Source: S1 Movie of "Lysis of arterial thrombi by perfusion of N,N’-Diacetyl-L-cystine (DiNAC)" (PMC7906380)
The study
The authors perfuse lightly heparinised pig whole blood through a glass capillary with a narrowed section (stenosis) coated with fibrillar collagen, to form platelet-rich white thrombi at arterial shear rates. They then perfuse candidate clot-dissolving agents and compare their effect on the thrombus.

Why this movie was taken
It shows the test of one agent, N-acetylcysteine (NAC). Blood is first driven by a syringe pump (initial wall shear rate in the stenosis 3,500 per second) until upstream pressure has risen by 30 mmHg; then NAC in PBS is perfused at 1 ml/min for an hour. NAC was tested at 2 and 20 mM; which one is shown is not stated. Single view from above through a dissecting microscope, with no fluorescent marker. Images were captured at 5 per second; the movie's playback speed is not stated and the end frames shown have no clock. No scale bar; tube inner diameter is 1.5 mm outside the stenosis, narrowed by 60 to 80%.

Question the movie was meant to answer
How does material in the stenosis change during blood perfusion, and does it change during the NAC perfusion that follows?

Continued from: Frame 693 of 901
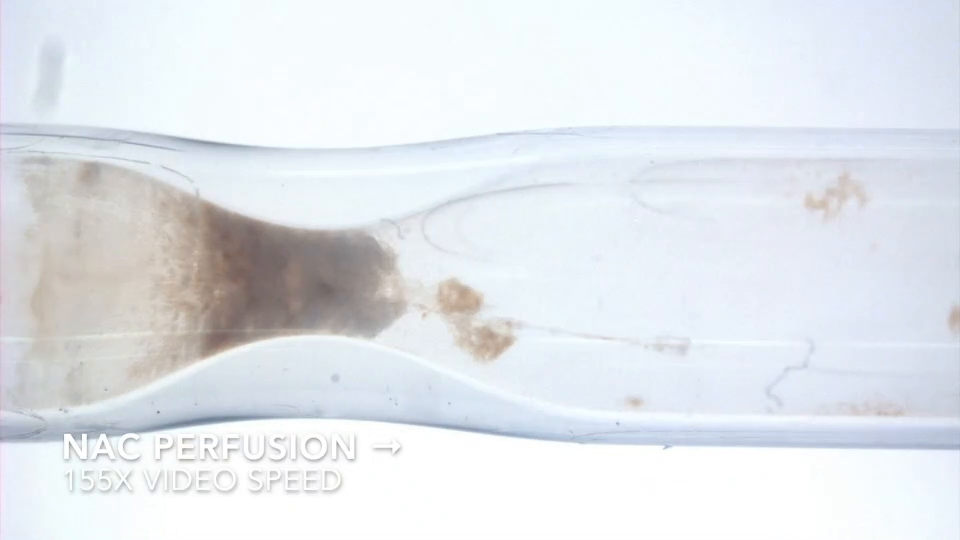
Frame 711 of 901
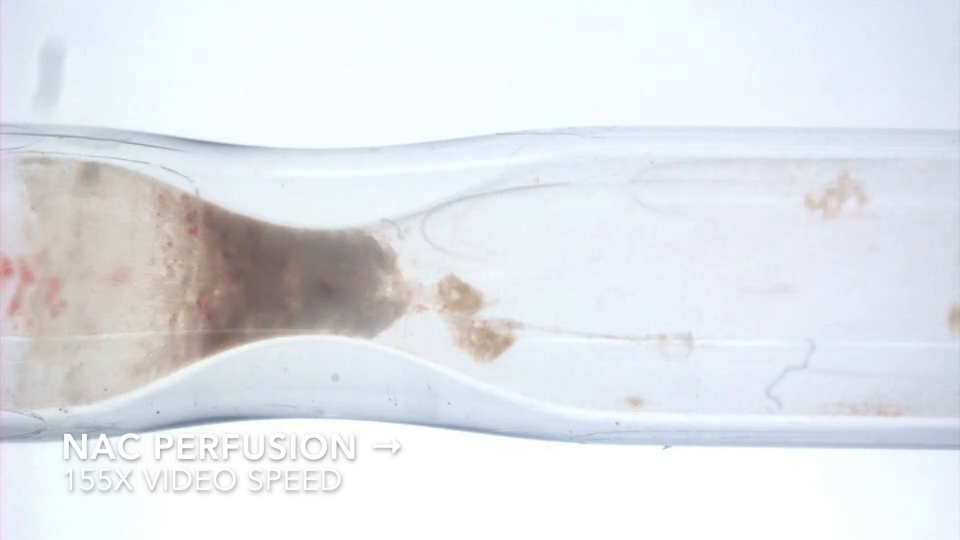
The thrombus is being washed by fresh pulses of leftover blood and withstands them. Over about a minute and a half (assumed frame rate), a diffuse red stream arrives from the inlet after a quiet start, while a plume leaves the throat. Both clear, then compact red clumps enter and denser streaks exit. By the end, a few clumps remain upstream and the outflow is nearly clear.

The red cells probably come from blood left or settled in the tubing, which shows that resupply from upstream is still possible this late. Their rapid appearance on both sides means the plug is permeable or channelled, and that red streaks or clumps downstream need not be pieces of the thrombus. Small red specks lodge on its granular upstream face, suggesting that it filters larger red-cell aggregates.

The throat's mottling, downstream edge and exit clumps barely change. These bursts therefore show passage of blood, not platelet loss; NAC may be weakening VWF links, but has not visibly reopened the throat.

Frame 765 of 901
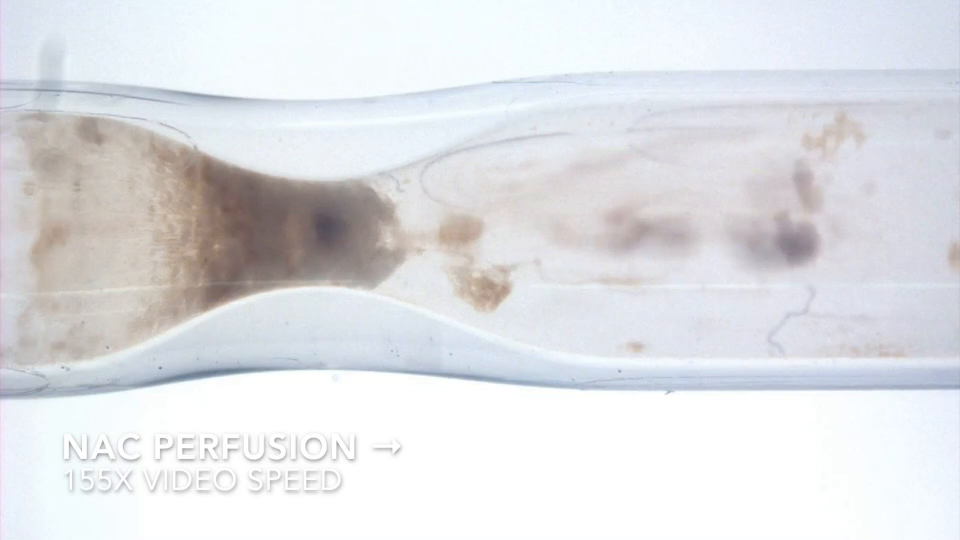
The thrombus stays quiet for most of this interval, then dark material passes it abruptly. For about four minutes (assumed frame rate) the last red clumps leave the inlet, red specks on the upstream face fade, and the outflow stays clear. By the final frame, large dark, blurred clumps lie downstream and a new dark spot sits in the throat. They could be platelet-rich pieces of the plug, whose neutral grey they share. Opaque red-cell clots crossing the channel would look equally grey when blurred by motion, so their origin is unsettled. The exit clumps reshape and most of the tethered strand disappears, suggesting stronger flow or a jolt.

The tube also shifts just beforehand, so handling may have dislodged material here or driven blood through the channel; NAC cutting VWF disulfides could have loosened deposit too, but nothing here isolates that. The main body and its downstream edge persist: material passes without visible reopening, roughly 49 minutes into treatment. At 30 frames per second the NAC segment totals about an hour, matching the protocol and supporting that assumed rate.

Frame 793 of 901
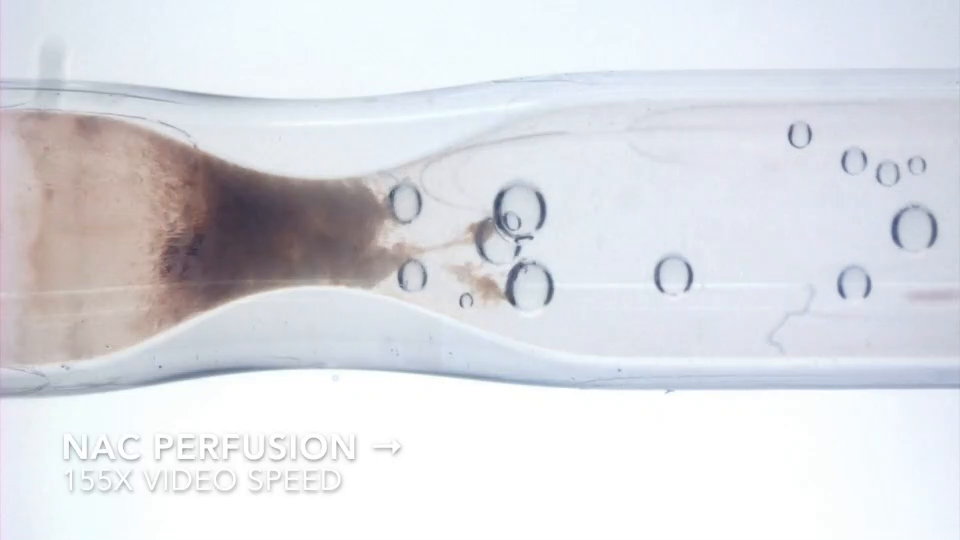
The thrombus withstands a violent disturbance of flow and stays lodged in the throat. Over about two and a half minutes, dense blood first floods both sides of the stenosis, then thins to a pale suspension with dark clumps near the exit, and clears to bubble-laden fluid. The throat's dark spot vanishes as this blood arrives, so it and some of the clumps were probably red-cell aggregates passing through. Bubbles collect on the plug's upstream face, and air later fills the downstream tube briefly, leaving a meniscus against the plug, before liquid and bubbles return. Air reaching the upstream face favours entry from the inlet through an open channel, though backflow from the outlet is not excluded.

The downstream wall deposits are lost. The exit clumps are squeezed together, then partly pulled apart, with one tethered to the plug by a strand. Surface tension at a moving air-liquid interface can do this without NAC cutting VWF. The upstream part of the plug ends much darker, probably from trapped red cells or compaction, while the downstream part of the throat changes little. The downstream edge draws back only slightly, probably by less than a tenth of a millimetre, so the throat is not visibly reopened.

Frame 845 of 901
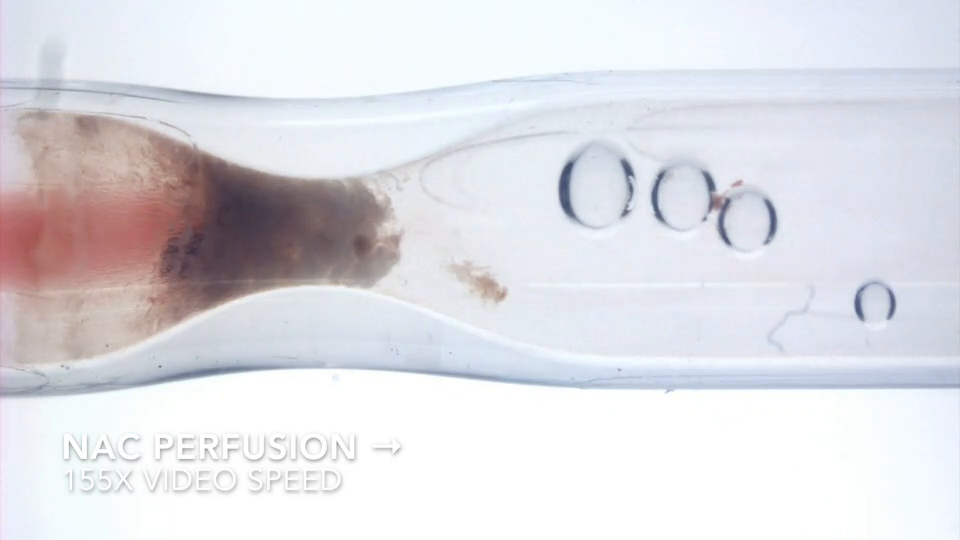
The thrombus loses more of its loose downstream attachments, but the dense mass in the throat holds. Over about four and a half minutes, the upper exit clump disappears first, while the other stays connected by a strand. By the end that link is gone, leaving an isolated clump that is probably stuck to the glass, and a darker knot at the plug's edge may be the recoiled strand. Stray aggregates lodge between bubbles, whose surfaces can capture or pull on material without help from NAC.

Red cells again collect upstream as a central band, and thin red streams leave the throat mid-interval, then fade while the band remains. The plug therefore leaks, while the band is probably made of cells settling or queuing in slow flow ahead of it.

Late bubbles enlarge almost in place while faint red streams still pass, so they probably cling to the glass. Gas leaving solution or coalescence could enlarge them, and their fixed positions say little about flow. NAC may have weakened VWF links, but the downstream edge has barely retreated: no visible reopening near the hour's end.

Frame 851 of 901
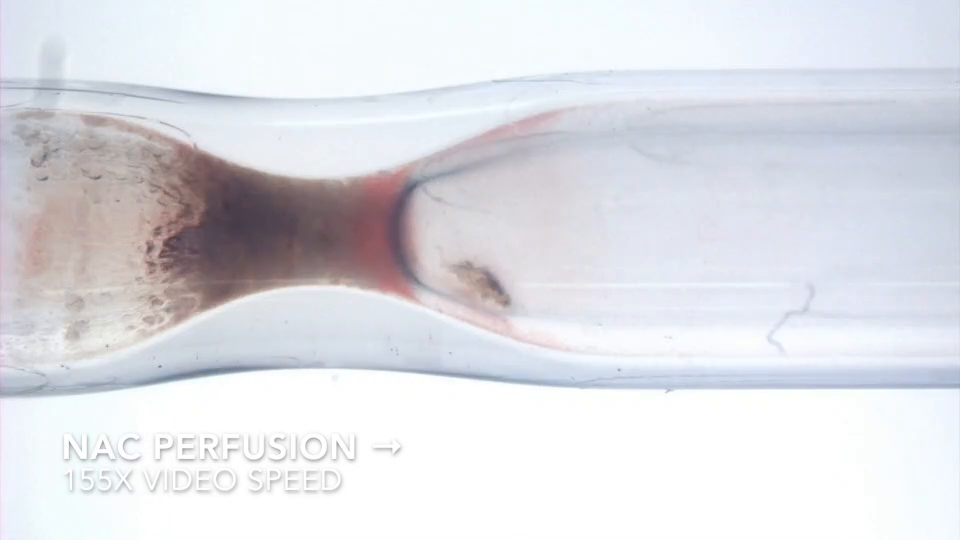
The thrombus lets a slug of blood through and stays lodged as air follows. Within about half a minute, dark blood fills the upstream tube while a dilute plume leaves the throat. About ten seconds later, most of the blood is downstream and the upstream side is nearly clear. By the end, downstream liquid and bubbles have given way to air, with a meniscus against the plug and a blood film on the wall.

Red cells therefore cross through at least one open channel. The downstream bubbles hold exactly their places while this blood passes, so they are stuck to the glass and do not track the flow. Upstream deposits gain sharp, pitted outlines while blood still fills the downstream side, as expected once air reaches them. Air therefore most probably came from the inlet and crossed the plug behind the blood.

The isolated clump survives, supporting attachment to the glass. The grey-brown core persists, but pooled blood obscures its downstream edge. The core is clearly cohesive, yet passing air and surface tension now confound any late NAC effect on VWF.

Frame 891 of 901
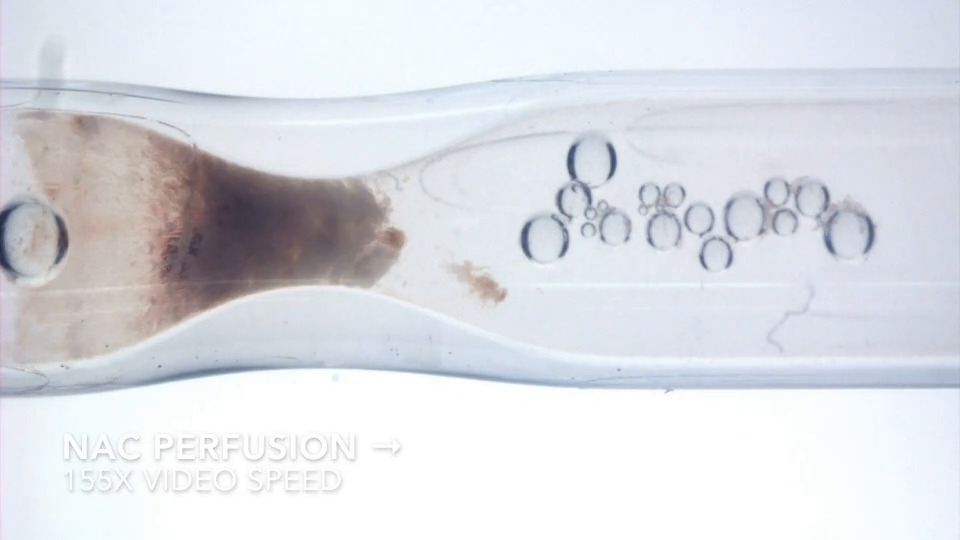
The thrombus ends this interval of about three and a half minutes still lodged across the throat. Liquid returns early, briefly tinted by leftover blood, and the pooled blood at the exit has cleared, exposing a ragged downstream edge close to its earlier position. After that no red stream or burst of fragments marks the flow, so its rate can no longer be judged.

A small knot swings out from that edge more than once, then draws back against the flow arrow. It is therefore tethered, and elastic recoil, slight backflow or a changing current could pull it back. The isolated clump stays fixed.

Downstream bubbles start small, swell almost in place and partly merge. A lone upstream bubble also swells several-fold with no visible merger, which favours gas leaving solution. Two larger bubbles then appear to merge on the upstream face, and the product jumps toward the inlet and sticks, probably rising along the widening roof. Clinging bubbles do not show that the fluid is still. The upstream deposit loses its pitted look once wetted, so those pits mostly reflected air.

If flow is slow here, NAC would reach the core largely by diffusion. Near the hour's end, any cutting of VWF has shed loose material at most, without visibly reopening the stenosis.

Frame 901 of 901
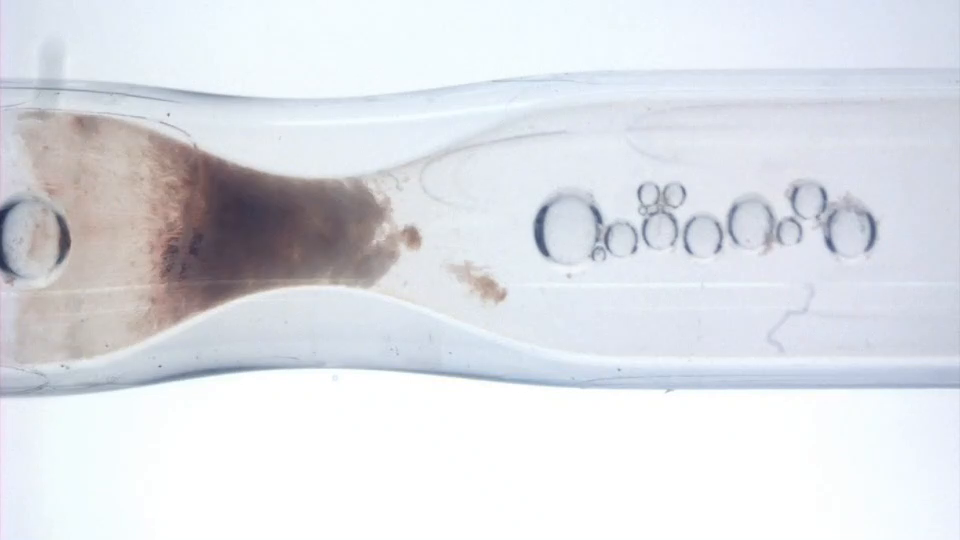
The thrombus ends the movie still lodged across the throat after about an hour of NAC perfusion. Over this last interval, under a minute, its grey-brown core, pale upstream deposit and ragged downstream edge keep their positions, and no red stream or free fragments leave.

Only the knot at the exit moves: it holds against the edge, then swings downstream again late on. Repeated excursions strengthen the case for a flexible tether, perhaps VWF- or fibrin-linked. Two nearby bubbles merge in the same short window, so their disturbance could have moved it, as could a small pulse through the plug. Most other bubbles stay put between mergers, but they adhere to the glass even when blood passes, so they do not reveal whether flow has stopped. Bubble enlargement here is mainly coalescence.

Overall, blood perfusion built a cohesive thrombus; treatment brought red-cell clearance, browning and passage of loose pieces or blood clumps, without visible reopening. NAC may have cut some VWF disulfides, but platelet links through αIIbβ3, and any fibrin, probably still hold the core. Poor delivery or an inadequate dose remains possible.

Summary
High-shear blood flow over collagen builds a platelet-rich thrombus. From other work, stretched VWF captures platelets, and αIIbβ3 then links them to one another [PMC6863762]. Times assume 30 frames per second, at which the NAC segment lasts about an hour, as in the protocol.

The stenosis showed no visible deposit for several minutes. Pale patches, probably platelets displacing red cells, strengthened gradually from about 5 minutes, were clear at roughly 7, and were thickening along the throat and its upstream slope at 12–15 minutes.

NAC perfusion was captioned by about 17 minutes. Over its first 10 minutes, red cells washed out downstream, exposing a grey, granular thrombus spanning the throat. Clumps then passed in brief bursts at about 21, 25 and 30–33 minutes of treatment, and dark clumps at around 49 minutes; some were probably red-cell aggregates. Leftover blood repeatedly crossed, so the plug leaked. Blood slugs, air and bubbles disturbed the last 10 minutes and removed some exit clumps. The core browned, and before that disturbance its downstream face crept outward by roughly 0.05 mm; it was still lodged at the end.

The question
Material in the stenosis clearly changes during blood perfusion: a blood-filled throat (frames 1–27) gains persistent, growing wall deposits (141–173). During NAC perfusion, red cells clear and loose pieces leave, but the core persists without visible reopening (309, 555, 765, 901).

The movie answers the descriptive question well, but whether NAC itself acts only partly. The study's separate PBS movie also keeps its plug for the hour and also holds a central red band upstream, so persistence and red-cell clearance do not need NAC. There, however, the core pales rather than browns, and only thin streams leave after the early washout, not clumps. The DiNAC movie shows what reopening looks like in this view: pieces leave and the throat clears. Each comparison is one vessel of different shape, and the NAC dose is unstated. Pressure or outflow would be needed to detect small changes in the channel. Air and handling confound late losses, and NAC could cut VWF disulfides without visible effect.

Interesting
First, the thrombus has two regions: a dense throat core that browns and stays, and a thin, paler upstream deposit with a fixed inlet-side margin. The darkening could be haemoglobin altered by the NAC solution, or tighter packing. I am fairly sure of the change, unsure of its cause. Absorption spectra of the core, and sections stained for platelets, VWF and fibrin after NAC or PBS at matched pH, would test it.

Second, the plug blocks most of the throat yet passes red cells and clumps in bursts, at least one just after a fluid front swept in. It probably contains channels that open under pressure surges. I am confident that it leaks; whether NAC reaches the core is a guess. Fluorescent tracers of several sizes, with pressure and flow recorded, would map access.

Third, the plug's downstream end slowly stretches while mid-throat stays fixed, and later a knot at the exit swings out and returns. Cutting VWF links might soften the plug, and tethers of VWF or fibrin could hold fragments before embolisation. The creep is measured and a tether is likely; their molecular basis is unknown. Labelled antibodies, then NAC or plasmin against buffer alone, all without bubbles, could identify it.

